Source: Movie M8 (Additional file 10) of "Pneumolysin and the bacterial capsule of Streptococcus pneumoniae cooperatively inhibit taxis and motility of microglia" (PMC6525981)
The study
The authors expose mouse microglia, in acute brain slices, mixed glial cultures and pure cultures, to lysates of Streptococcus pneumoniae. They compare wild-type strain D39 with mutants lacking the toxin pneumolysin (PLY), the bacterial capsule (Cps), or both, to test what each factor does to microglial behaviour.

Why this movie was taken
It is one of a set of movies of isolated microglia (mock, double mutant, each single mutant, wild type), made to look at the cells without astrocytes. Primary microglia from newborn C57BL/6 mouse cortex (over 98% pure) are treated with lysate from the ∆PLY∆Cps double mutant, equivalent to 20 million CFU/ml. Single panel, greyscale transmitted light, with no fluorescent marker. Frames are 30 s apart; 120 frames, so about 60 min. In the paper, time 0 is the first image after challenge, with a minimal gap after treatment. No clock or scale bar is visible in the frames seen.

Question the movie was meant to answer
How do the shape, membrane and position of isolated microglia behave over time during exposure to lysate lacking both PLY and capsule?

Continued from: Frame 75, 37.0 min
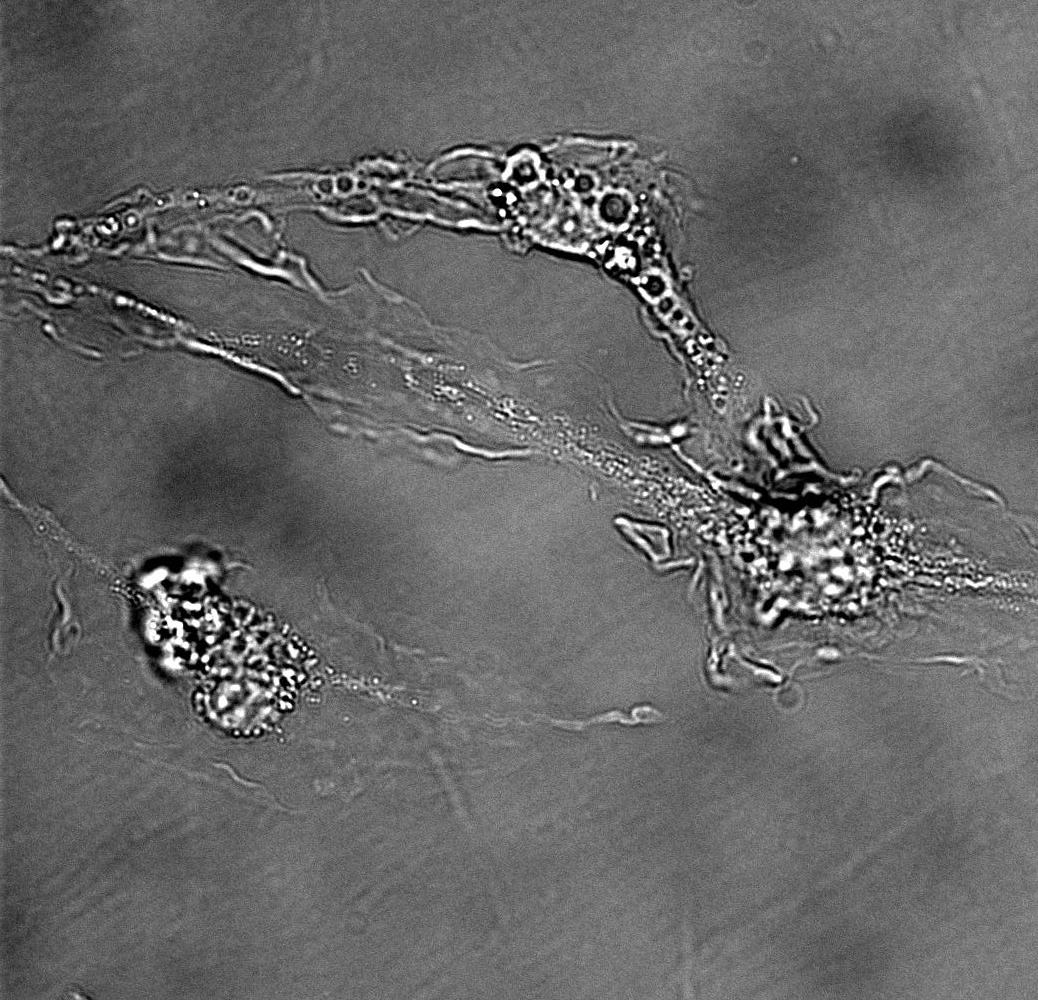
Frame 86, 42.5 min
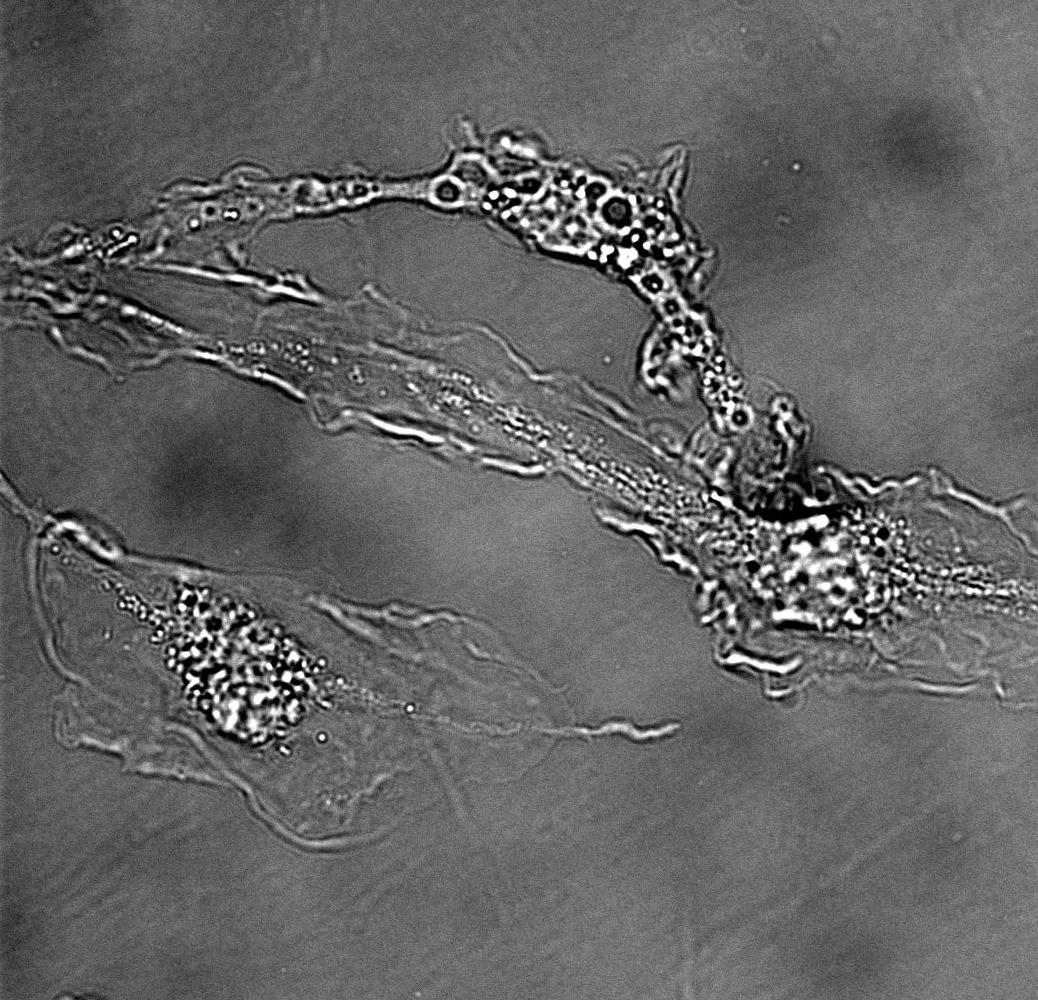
The lower microglial cell turns its raised membrane back into spread area, reaching one of its broadest footprints so far. The knobs along its body subside by 39.0 min, leaving a single granule-filled oval, while a smooth lamellar front advances around the side away from its neighbours. The body itself is flatter: its thick, high-contrast zone is only about half as extensive as at 4.0 min, so cytoplasm has probably spread with the lamella. Cortical tension probably eases as Rac/Arp2/3-driven actin pushes the edge. A looped fold rises at the process base at 39.0 min and shifts outward along the process by 42.5 min, behaving more like a travelling ruffle than a stationary bleb. The neighbour-facing sheet also widens, then its edge folds by 42.5 min.

The upper cell gathers its process veils into a clump of round bodies by 39.0 min, then draws it into a slim process by 41.5 min, with a large dark-centred vacuole standing at its junction with the body. This again fits macropinocytosis, though sealing is unseen. Beside the body, a curled sheet crumples and partly flattens. The first large vacuole, which had moved in from the free end, has not shrunk since 25.0 min. In other macrophages macropinosomes shrink as they resolve (PMC9630563), so its resolution may be slow. The arm raises a new folded flap.

The middle cell extends nearly continuous ruffled margins along its process, so vigorous protrusion now involves all three cells.

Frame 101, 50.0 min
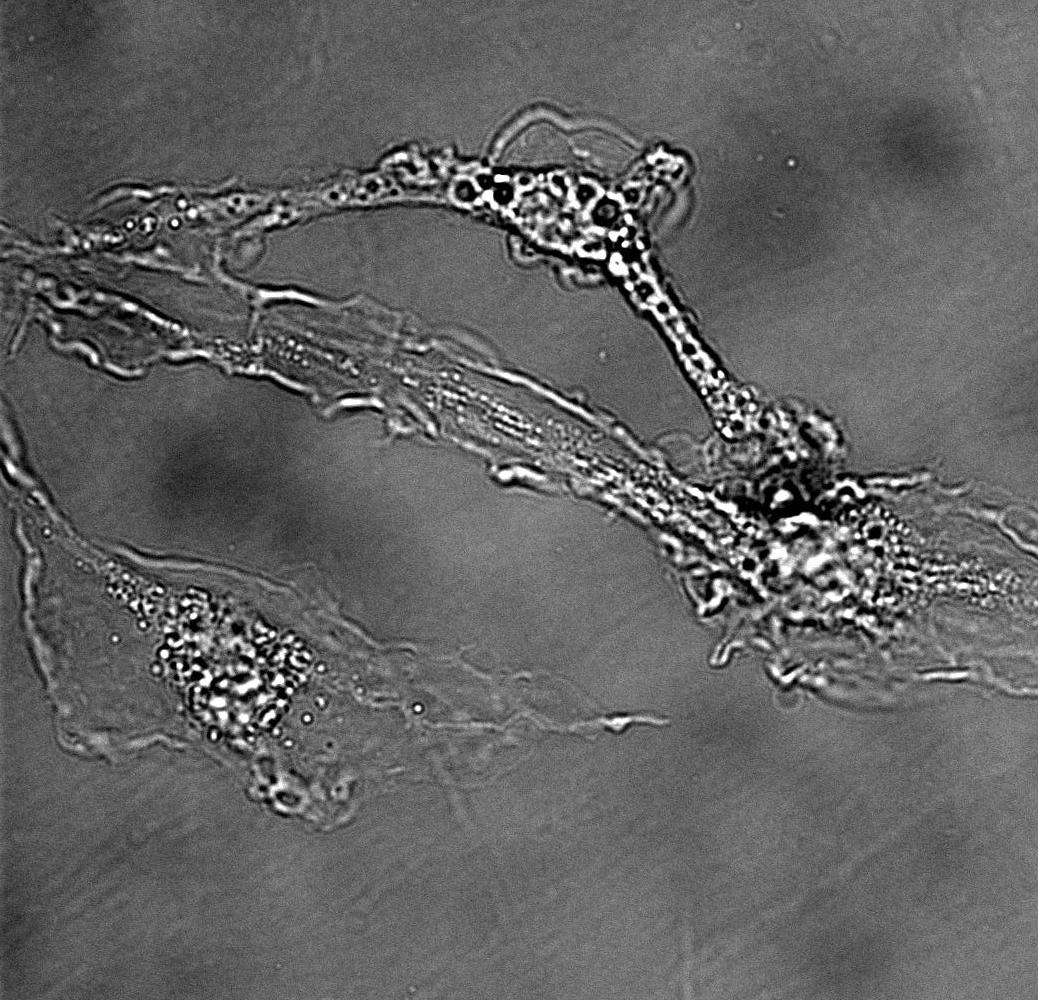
The upper microglial cell pulls its arm into a taut strand while apparently turning folded membrane into vacuoles. The arm's flap curls into a cluster of dark-centred bodies by 44.0 min and merges into the arm by about 46.0 min. By 50.0 min the arm is narrow and straight, with vacuoles nearly in single file, fitting cortical contraction against an anchored end. A second large vacuole appears beside the one at the process junction from 46.0 min and persists. This again suggests macropinocytosis, although sealing is unseen. Protrusion continues too: a body spike becomes a stalked knob, and a broad veil arcs over the body by 50.0 min.

The lower cell first flattens its ruffles, then loses ground on the side away from its neighbours. Its edge draws inward at 49.0 min and crumples into a clump beside the body by 50.0 min, probably through local adhesion release and contraction. Ruffles near its main process persist, and granules spread into the process base, so this is not wholesale collapse.

The middle cell stays in place while breaking its body-margin ruffles into shorter folds.

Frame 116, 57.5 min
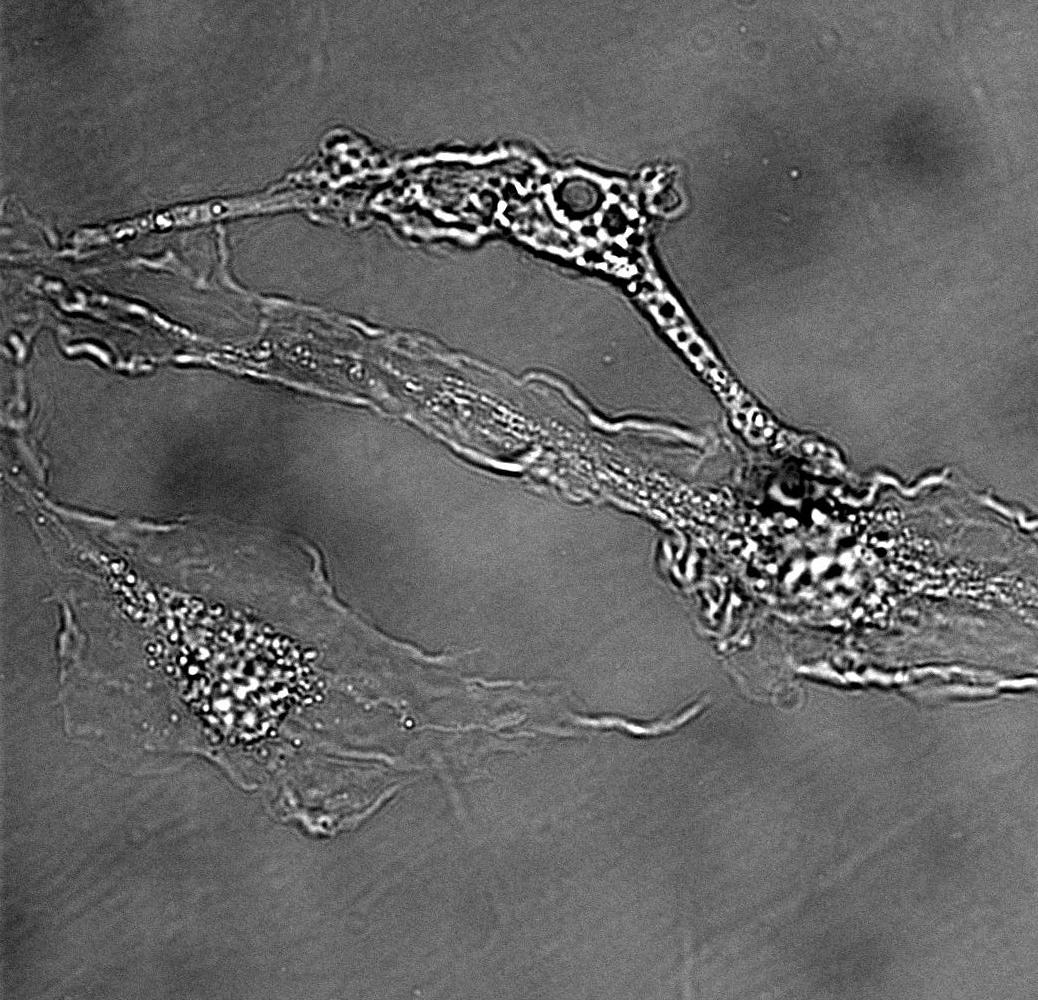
The upper microglial cell now gives the best evidence so far that a ruffle becomes a macropinosome. Its arched veil folds down onto the body by 52.5 min, leaving a lens-shaped space beneath the folded membrane at 54.0-56.0 min. Between 57.0 and 57.5 min the space rounds up into a circular vacuole about 1.6 times as wide as the older one beside it, which had moved in from the free end. Actin-driven folding, closure and rounding would explain this, although the seal itself is unresolved and vacuole fusion could contribute.

A flap at the arm's base thickens into a clump by 52.5 min, then spreads along the arm. By 57.5 min the arm is slim again, with vacuoles nearly in single file, so its contraction was interrupted rather than final. Folded sheets also lengthen the body along its process.

The lower cell quickly reverses its local retreat: its clump flattens and a broad sheet returns by 52.5 min. The recovery does not last. From 55.5 min the same far margin lifts and draws in, and a rounded flap that opens there at 56.5 min is crumpling by 57.5 min, so this sector cycles between spreading and folding within minutes. The middle cell pushes a thin veil toward the arm's contact site from 54.0 min.

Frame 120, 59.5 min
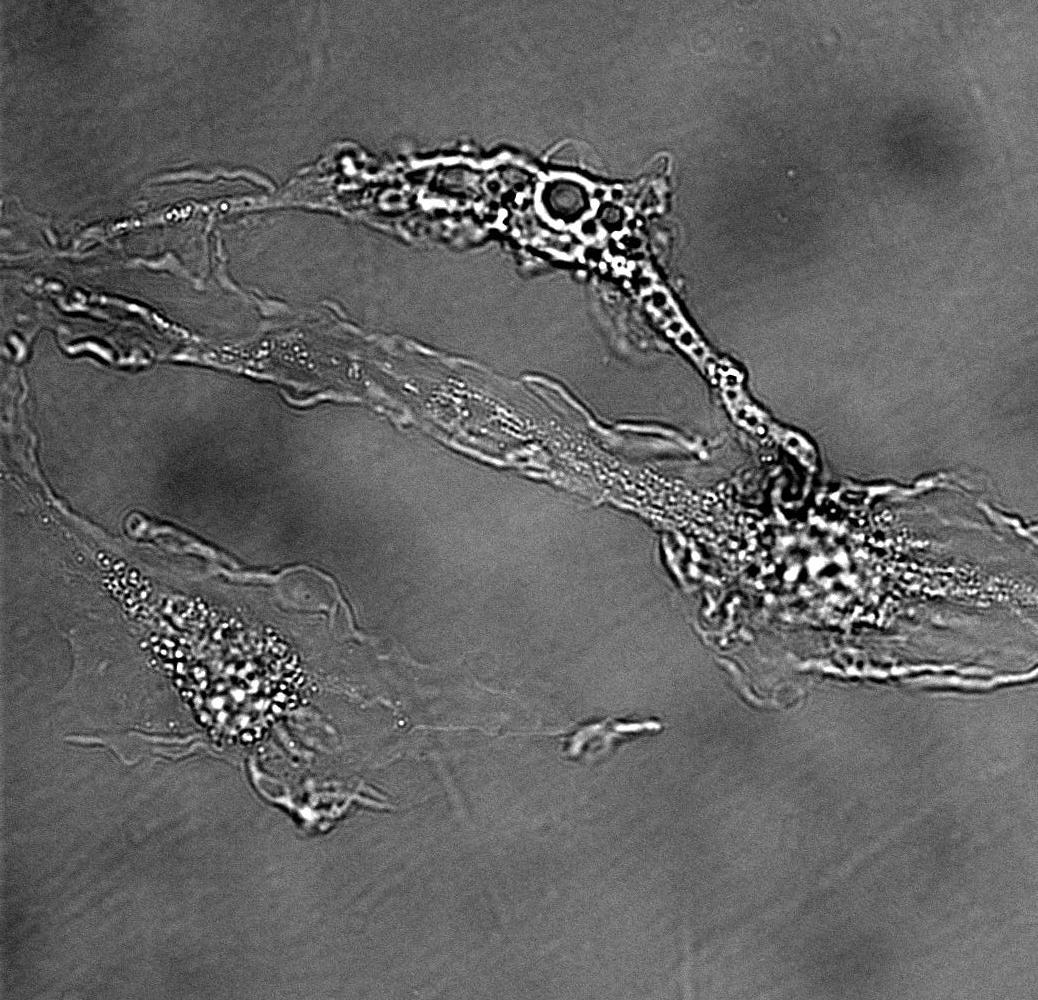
The lower microglial cell folds much of its spread margin again as the hour ends. The edge away from its neighbours crumples into a clump by 58.0 min, the strand tip curls into a bright knob at 58.5 min and a folded cluster on a thin tether by 59.5 min, and the neighbour-facing edge lifts into a thick ruffle. Weakened adhesion with cortical tension probably explains this. A faint sheet remains around the body, so the cell is not fully collapsing.

The upper cell keeps its new large vacuole, favouring a lasting internal compartment over a transient fold. Its arm kinks and bulges from 58.5 min, as if tension along it has eased, while thin veils open beside both arm and process by 59.5 min. The middle cell barely changes.

Over the hour, the three cells cycle between ruffling, retraction and respreading with little net movement or sign of lysis. This movie alone cannot show whether the lysate drives that activity.

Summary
Microglia survey and take up material by cycling their actin cortex: Rac/Arp2/3-type protrusion probably raises lamellae and ruffles, while actomyosin tension and adhesion release fold them back. Three adherent, polarized cells did this throughout the hour, each on its own schedule. The lower cell withdrew most of its lamella by 1.0 min, leaving tethered fibres. These thickened and branched by 4.0 min, were joined by thin webs at 5.5 min and were then apparently overgrown by a sheet, so respreading began within about five minutes of the retraction. The sheet had a clear front by 8.5 min and the lamella was largely rebuilt by 15.5 min, then alternated between sectors while the thick body gradually flattened. It reached one of its broadest footprints at 42.5 min, and part of its margin was folded again at 59.5 min. The upper cell turned from ruffling alone to ruffling with vacuole accumulation: distinct dark-centred circles rose from about 4 to about 14 per frame over the first 20 min, then levelled off. A large vacuole formed at its free end by 25.0 min, moved inward and persisted to the end; a larger one rounded up by 57.5 min. Its arm slimmed around a file of vacuoles. The middle cell kept its axis and mainly reshaped its margins, most vigorously around 42.5 min.

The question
The movie answers the descriptive question clearly for these three cells. Shape is dynamic and partly reversible: the lower cell retracts and respreads (0, 6.5, 18.0 and 59.5 min), while the upper cell's arm narrows (37.0 min). Membrane ruffles and folds throughout, and vacuoles accumulate in the upper cell (18.0, 37.0 and 59.5 min). Bodies show little net displacement, and no cell lyses or detaches, which argues against rapid gross lysis but cannot exclude sublethal damage. The movie alone does not answer the causal question, having no pre-treatment frames. In the paper's mock movie, membrane activity per 30 s is only slightly lower, so vigorous movement needs no lysate. That mock field shows few dark-centred circles (about 1-3 per frame), whereas the ∆PLY and wild-type fields show roughly 10-30. Vacuolation may therefore be linked to lysate exposure in general, but this rests on one field per condition, and here on one cell, with differing image contrast and perhaps scale.

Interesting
1. The upper cell accumulates large, lasting vacuoles where ruffles folded, whereas its neighbours show only one or two dark-centred circles at a time. The free-end vacuole did not shrink over about 35 min, although macropinosomes in other macrophages shrink as they resolve (PMC9630563). This suggests macropinocytosis with variable uptake and slow resolution. I am moderately confident, since sealing was never seen and endosome swelling or fusion is possible. Fluorescent dextran with a membrane dye, with or without EIPA, in mock and lysate cells would test it.

2. The lower cell's body stays thick and compact while a thin lamella spreads around it (18.0, 37.0 min), and only later flattens, its high-contrast zone falling to about half by 42.5 min. Contraction and protrusion may be controlled in separate zones. I am fairly confident of the pattern, less so of the mechanism. Rho and Rac biosensors, with ROCK or Arp2/3 inhibition, would test it.

3. The lower cell refills its old footprint by way of fibres left at its retraction (4.0-8.5 min), resembling daughter cells that respread along retraction fibres after division (PMC7614879). Its adhesions may store a memory of shape. I am moderately confident, since the sheet is nearly invisible at first. LifeAct with a membrane dye and paxillin would show whether protrusion starts at the fibres, and cutting them should misdirect it.

